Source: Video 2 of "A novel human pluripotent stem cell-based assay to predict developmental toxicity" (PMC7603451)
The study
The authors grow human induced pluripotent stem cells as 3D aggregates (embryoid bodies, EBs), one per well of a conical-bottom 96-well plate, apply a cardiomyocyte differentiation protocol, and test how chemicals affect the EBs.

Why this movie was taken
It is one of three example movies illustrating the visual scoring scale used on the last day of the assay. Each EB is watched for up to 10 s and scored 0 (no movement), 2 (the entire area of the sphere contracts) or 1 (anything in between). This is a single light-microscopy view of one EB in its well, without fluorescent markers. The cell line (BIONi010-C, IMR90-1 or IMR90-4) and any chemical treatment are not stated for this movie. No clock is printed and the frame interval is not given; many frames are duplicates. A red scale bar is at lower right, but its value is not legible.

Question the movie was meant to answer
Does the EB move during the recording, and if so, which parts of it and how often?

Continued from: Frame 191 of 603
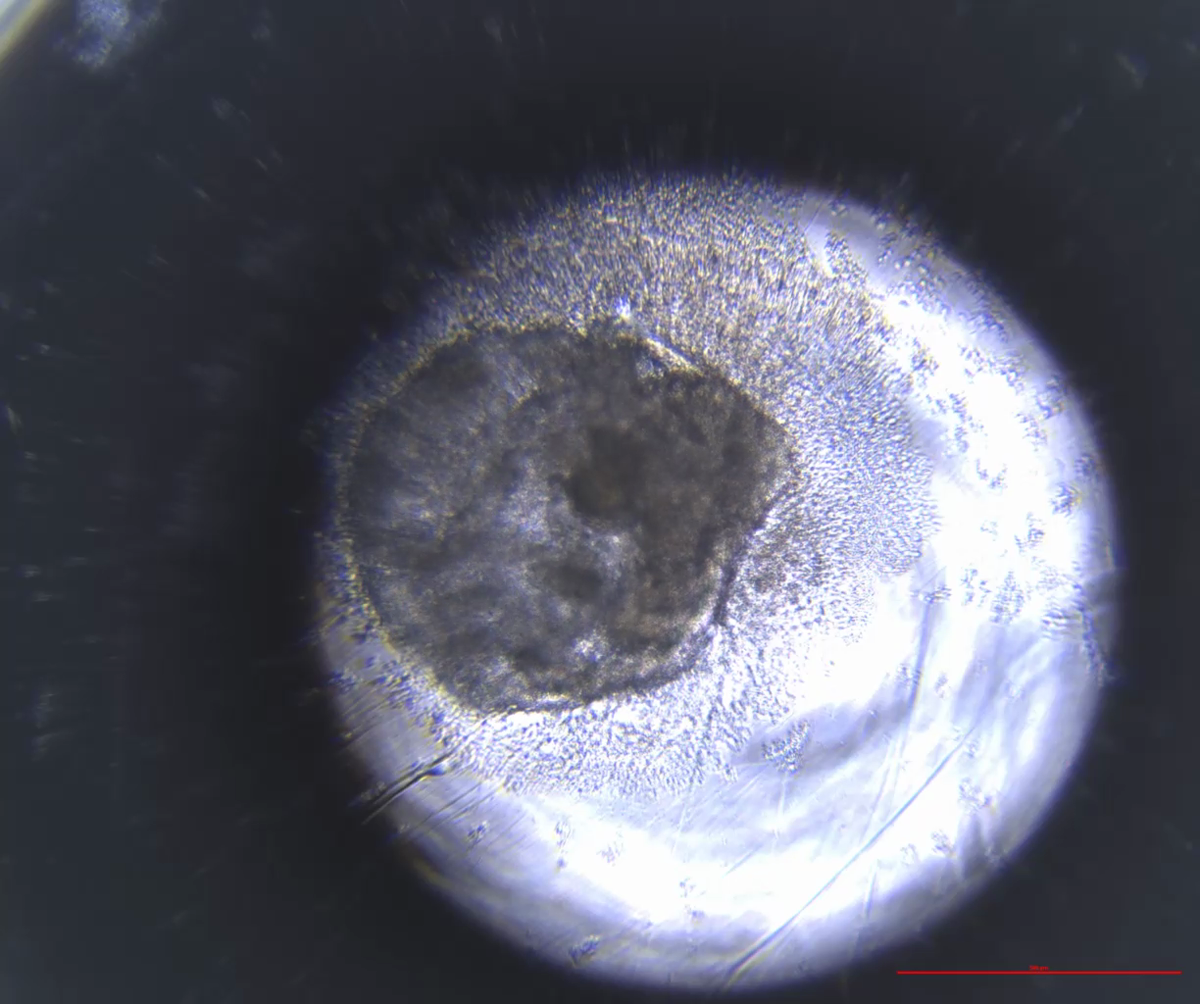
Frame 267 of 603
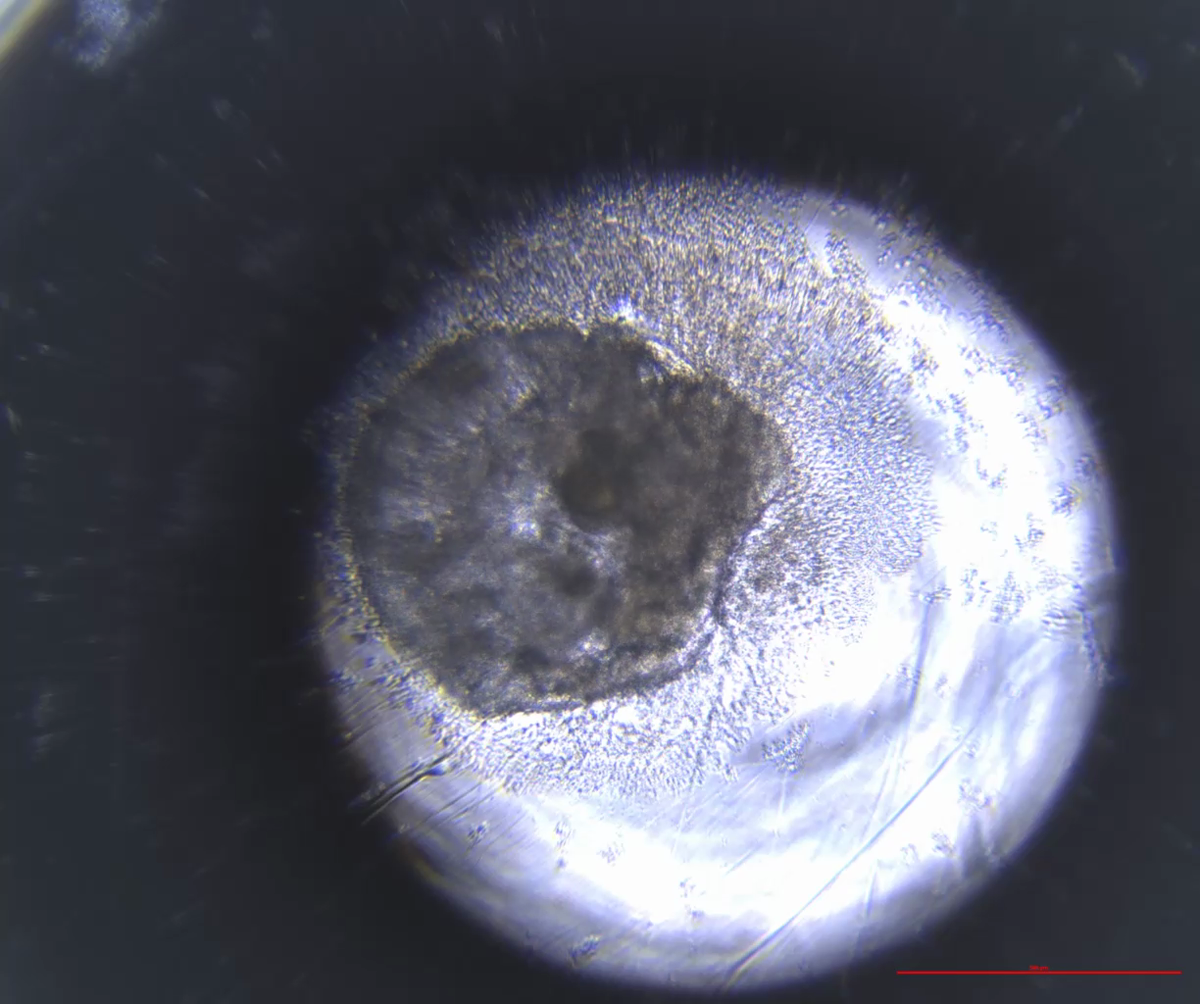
The embryoid body completes its fourth beat, returns to diastole and, in the last frames, starts a fifth. Recoil is fastest just after the contraction: the core has covered about half of its return by frame 200 and most of it by 204. The shoulder then rounds off and its cleft narrows more gradually, with little change after about frame 242. This two-phase return fits cross-bridges releasing as cytosolic calcium falls, followed by viscous creep of the passive tissue and attachments, though the movie cannot separate these contributions.

The tissue stays at rest until about frame 263. By frame 267 the lower rim has already covered about half of its inward movement, while the core has barely shifted and the shoulder is still rounded. Shortening therefore shows first at the rim and not in the dense-core lobe, as in the fourth beat, which argues against the lobe alone pulling on an otherwise passive body.

About 86 frames separate this onset from the fourth, somewhat more than the 74 before it, or about 1.4 seconds if the movie spans 10 seconds. The quick opening run has given way to a slower rhythm.

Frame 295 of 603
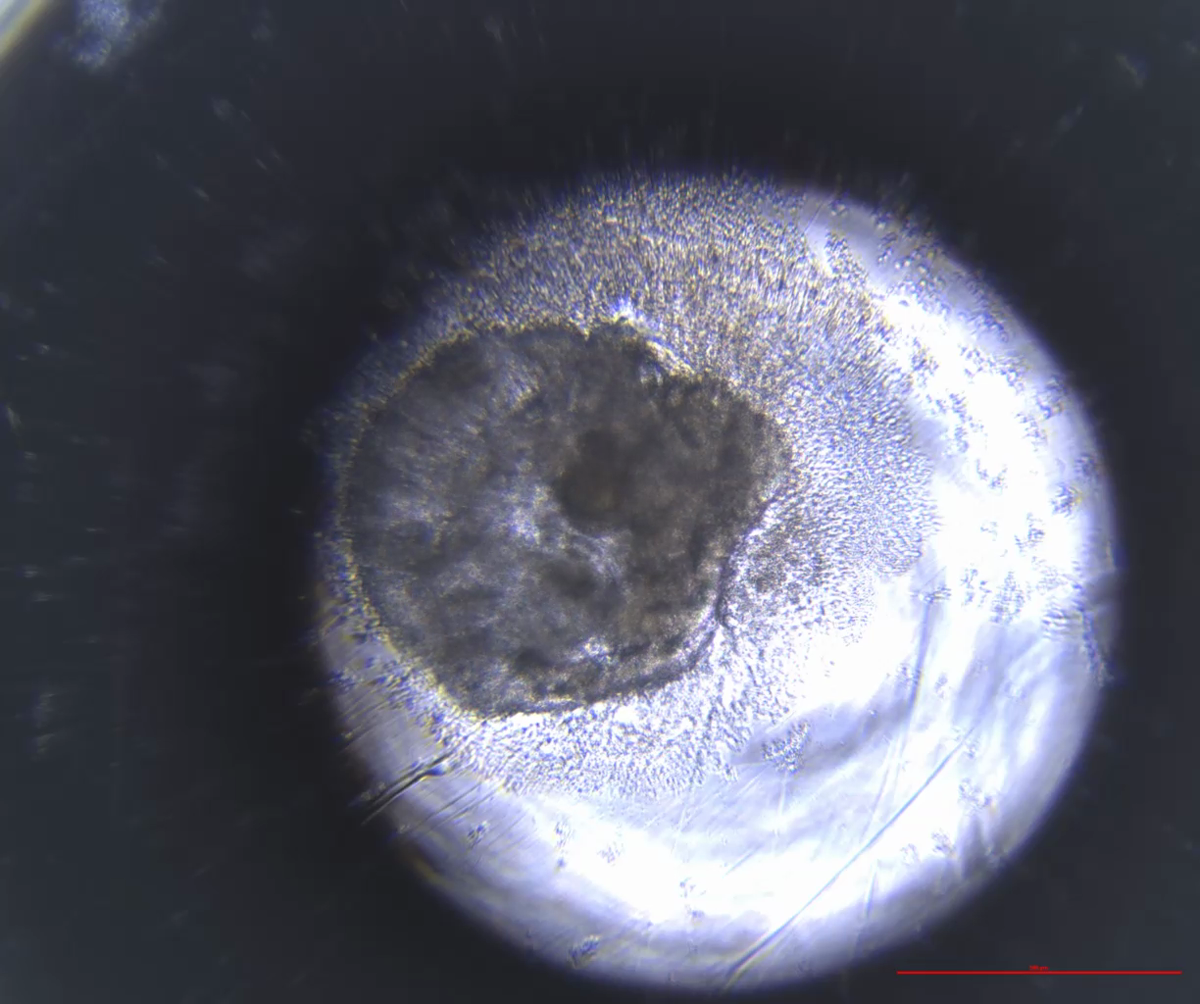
The embryoid body carries its fifth beat to full deformation and relaxes again, so its contraction is repetitive and the same parts move each time. By frame 272 the lobe has a straight, angular shoulder with the pale gap reopened; core and lobe are at full extent near frames 275 to 277. Recoil is under way by about frame 281, half complete near 285, and by frame 295 the core is within about an eighth of its resting position. Such a fast rise and more gradual return is what calcium-triggered shortening followed by calcium removal would give.

The 86 or so frames since the fourth onset are about 1.4 seconds if the movie spans 10 seconds, or roughly 42 beats per minute. Spontaneously firing control iPSC-derived cardiomyocytes in another study averaged 41 per minute (PMC3433449), so this is plausible, but the earlier run was much faster.

At full extent the lobe is shorter along the line from core to tip and wider across it, while the half away from the lobe is stretched as the core leaves it. The far half therefore ends up lengthened, although its early movement suggests it may not be wholly passive.

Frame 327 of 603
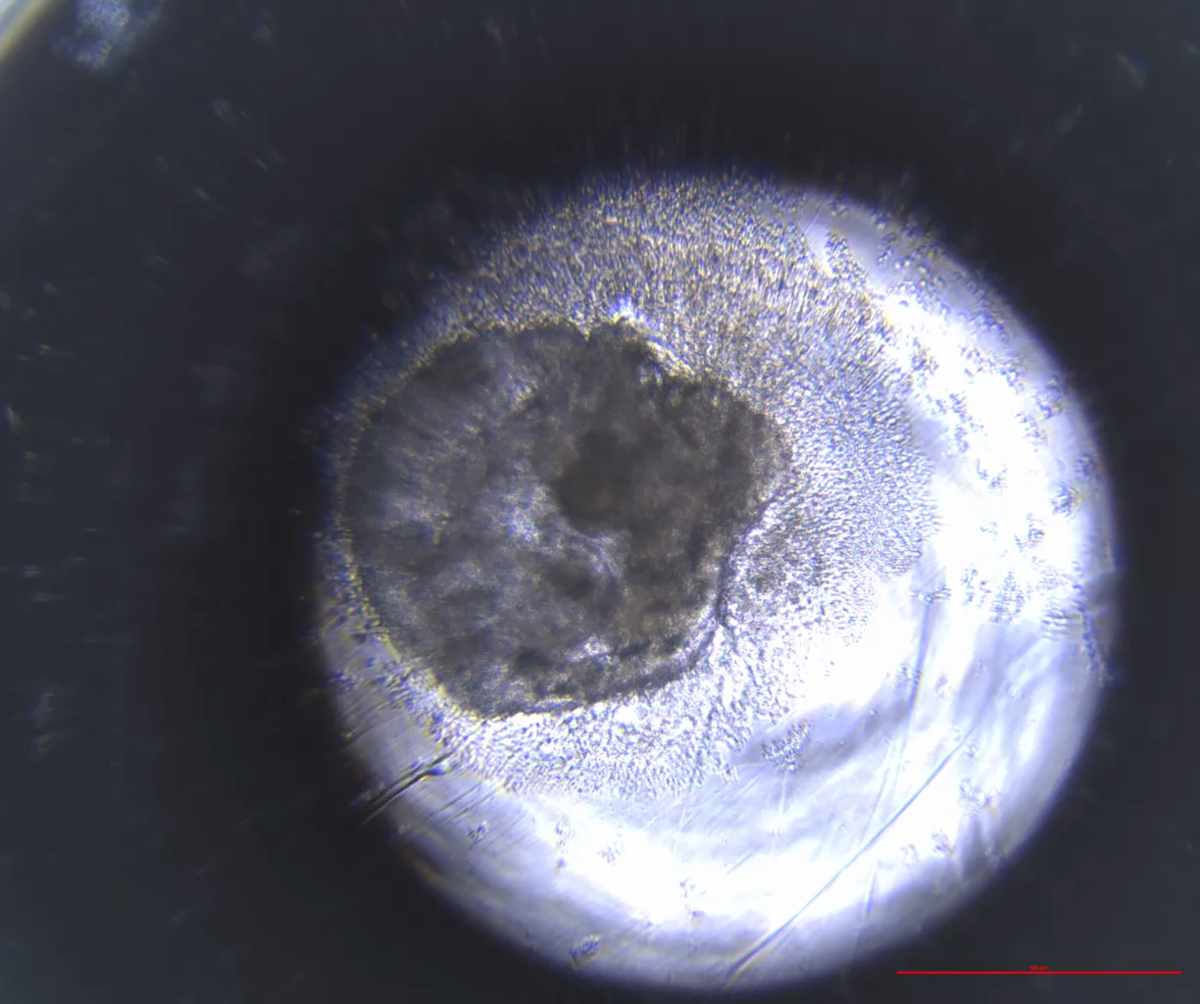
The embryoid body finishes its fifth relaxation and stays in diastole. The dense-core lobe keeps its rounded shoulder and narrow cleft, and the pale central tissue settles only slightly, mostly before about frame 311. After that, any remaining shift is no larger than flicker. The tissue has therefore returned to nearly the same resting shape after another beat, with no visible tearing from the attached layer or lasting shortening. This is what elastic, anchored tissue would do once cytosolic calcium falls and cross-bridges release.

No sixth beat begins in this stretch, and none is yet overdue in the slower rhythm. About 60 frames have passed since the fifth onset, against 74 and 86 before the fourth and fifth. If the pacemaker cells keep that range, the next contraction should start at roughly frames 341 to 353, which would test whether the slower rhythm is regular. The pause is already about twice as long as the intervals of the opening run, so no fast run has resumed.

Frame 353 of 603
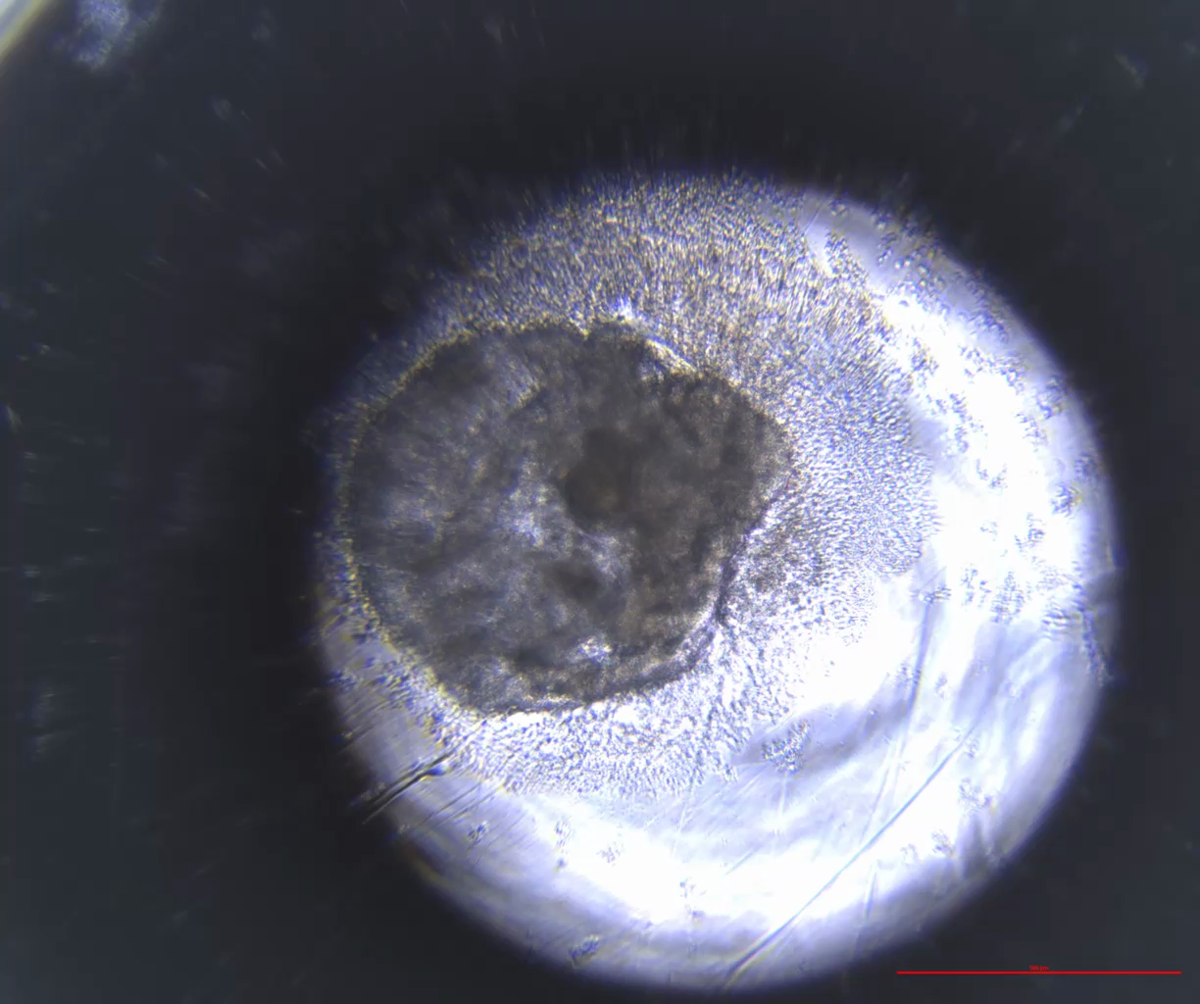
The embryoid body fires a sixth beat slightly earlier than I projected, so even its slower rhythm varies. The lower rim and central tissue are already shifting by frame 335. By frame 340 the shoulder is angular with its gap reopened, and core and lobe reach full extent near frame 345. Recoil then starts at once: by frame 353 the core and shoulder have covered about half of their return, so relaxation is well under way.

About 69 frames separate the fifth and sixth onsets, against 74 and 86 before, so my forecast of frames 341 to 353 was too late. Beat-to-beat variation is normal in iPSC-derived cardiomyocytes (PMC6773847), where small changes in pacemaker currents or calcium cycling shift the time to threshold. A competing focus or variable conduction could do the same, but the deformation is the same and the lower rim again moves before the core, which offers no sign of a new origin.

The contraction is as large as the earlier ones. Strain again crosses nearly the whole body, and the far margin draws in only slightly.

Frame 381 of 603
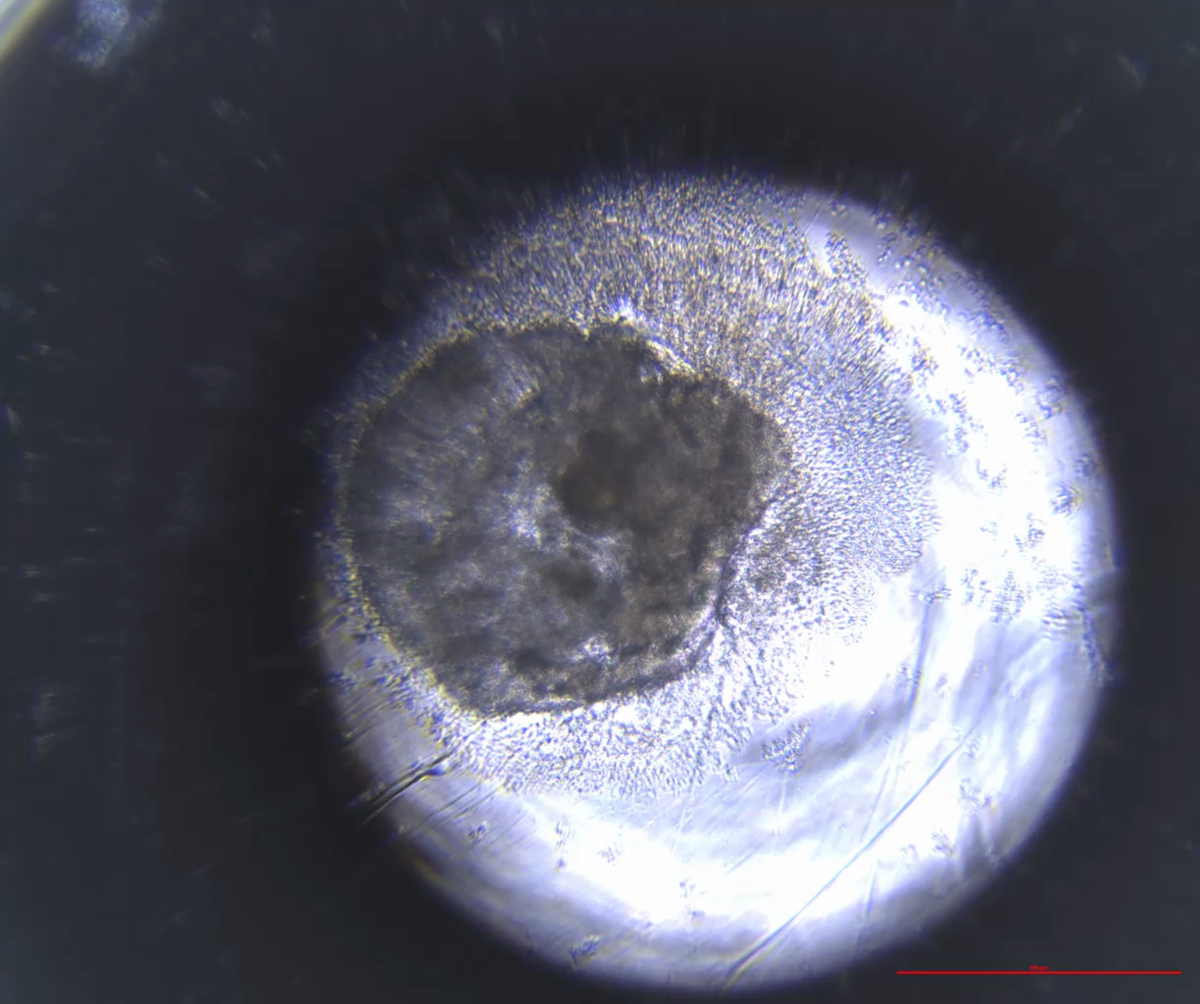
The embryoid body fires a seventh beat before relaxation from the sixth is complete. By frame 357 the core has slid back to about a fifth of its excursion, but by frames 362 to 367 it is fully displaced again and the shoulder is straight and angular. The lobe then relaxes, half of the way by about frame 375, and by frame 381 the core is still short of rest by nearly a fifth.

This beat comes only about 23 frames after the sixth onset. It is not small: the tissue reaches the same extent as in the other beats, although it starts from a partly shortened position and so travels less. It resembles the opening run, when beats followed each other after 32 and 25 frames, so closely spaced beats are a recurring feature of this body and not a single accident.

A premature beat could come from an afterdepolarization, re-entry, a second focus or a pacemaker that briefly fires faster. In another study, delayed afterdepolarizations appeared in 3 of 16 control iPSC-derived cardiomyocytes and early ones in none (PMC3433449). None of these can be distinguished here without electrical or calcium recordings.

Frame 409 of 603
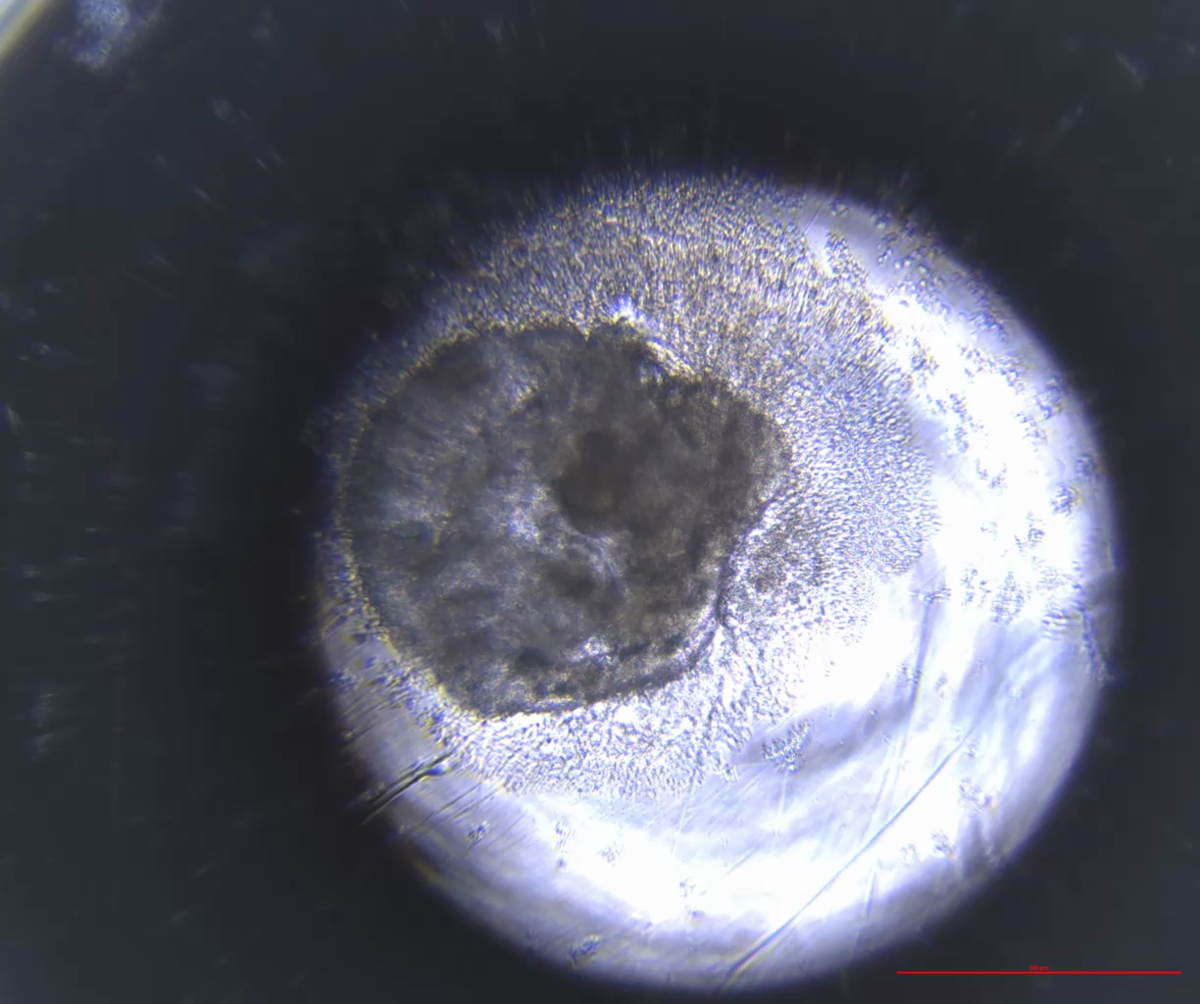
The embryoid body completes its relaxation after the early seventh beat and returns to diastole. The dense-core lobe keeps its rounded shoulder and narrow cleft while the core and the lower rim settle slightly, mostly before about frame 395. Later shifts are close to flicker. The lobe regains nearly its earlier resting form, so the incomplete relaxation noted at frame 381 was temporary and not a sustained contracture. Cytosolic calcium has probably been cleared enough for the cross-bridges to release, with passive tissue then creeping back.

No eighth beat appears in this stretch, about 50 frames after the seventh began. The short interval before that beat therefore has not turned into a sustained fast rhythm: the fast episode is a pair this time, where the opening one was a run of three. A brief burst from an unstable pacemaker, an afterdepolarization or a second focus would all fit.

The pale central tissue also resettles, and the far half eases back with it.

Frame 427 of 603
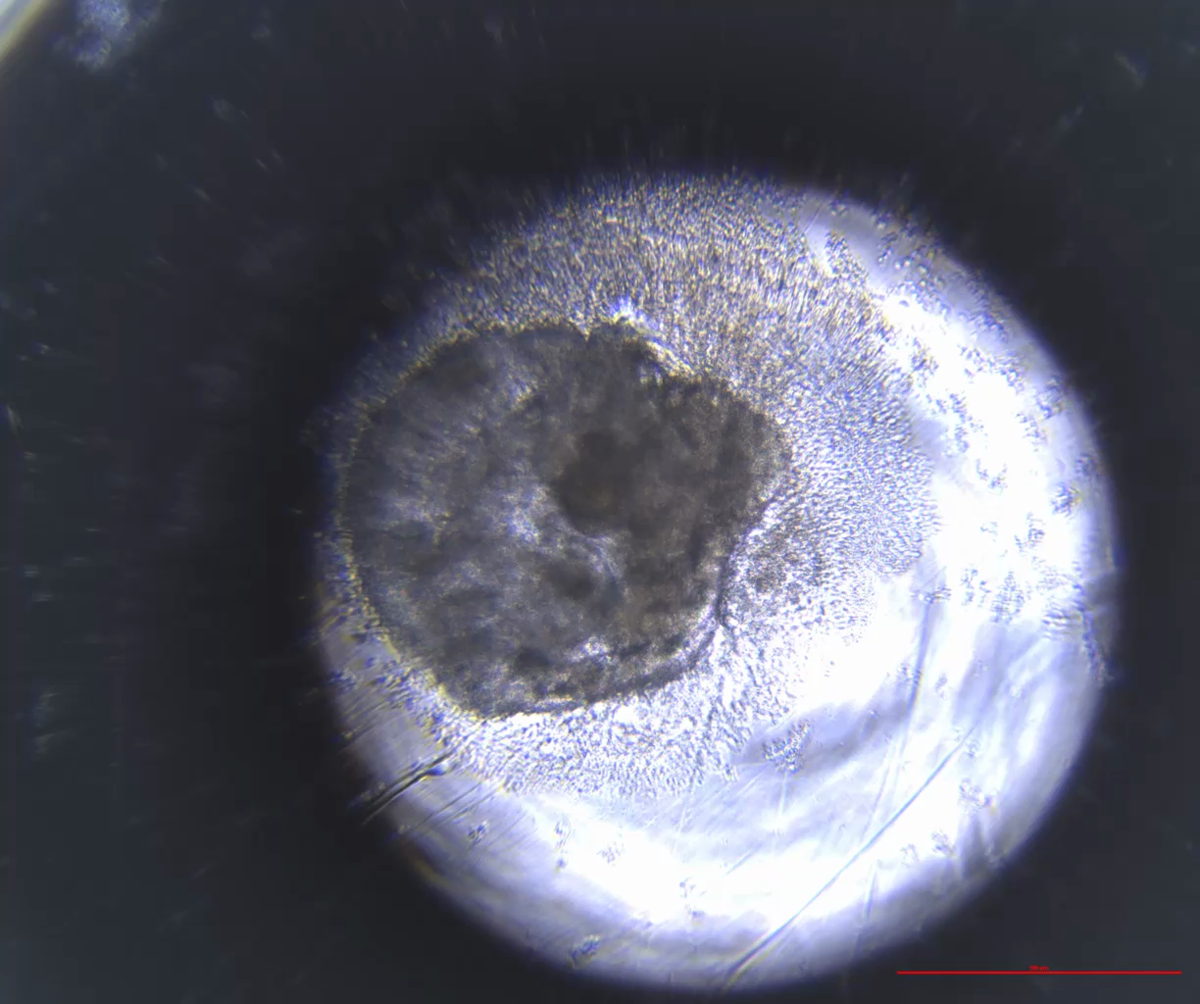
The embryoid body stays in diastole, with no eighth beat. The dense-core lobe keeps its rounded shoulder and narrow cleft, and neither the core nor the pale central tissue shifts by more than a small residual creep. Each earlier contraction deformed the body for some 20 frames or more, so one starting here could not have gone unseen.

The pacemaker has now been quiet for about 68 frames since the seventh onset, perhaps 1.1 seconds if the movie spans 10 seconds. That is well beyond the 23 to 32 frames of the closely spaced beats and almost equal to the shortest of the longer intervals, 69 to 86 frames, so the muscle is probably back in its slower rhythm. An early beat can also reset a pacemaker or be followed by a longer pause, but only the next onset could show this. The stable resting shape again argues against residual contracture.

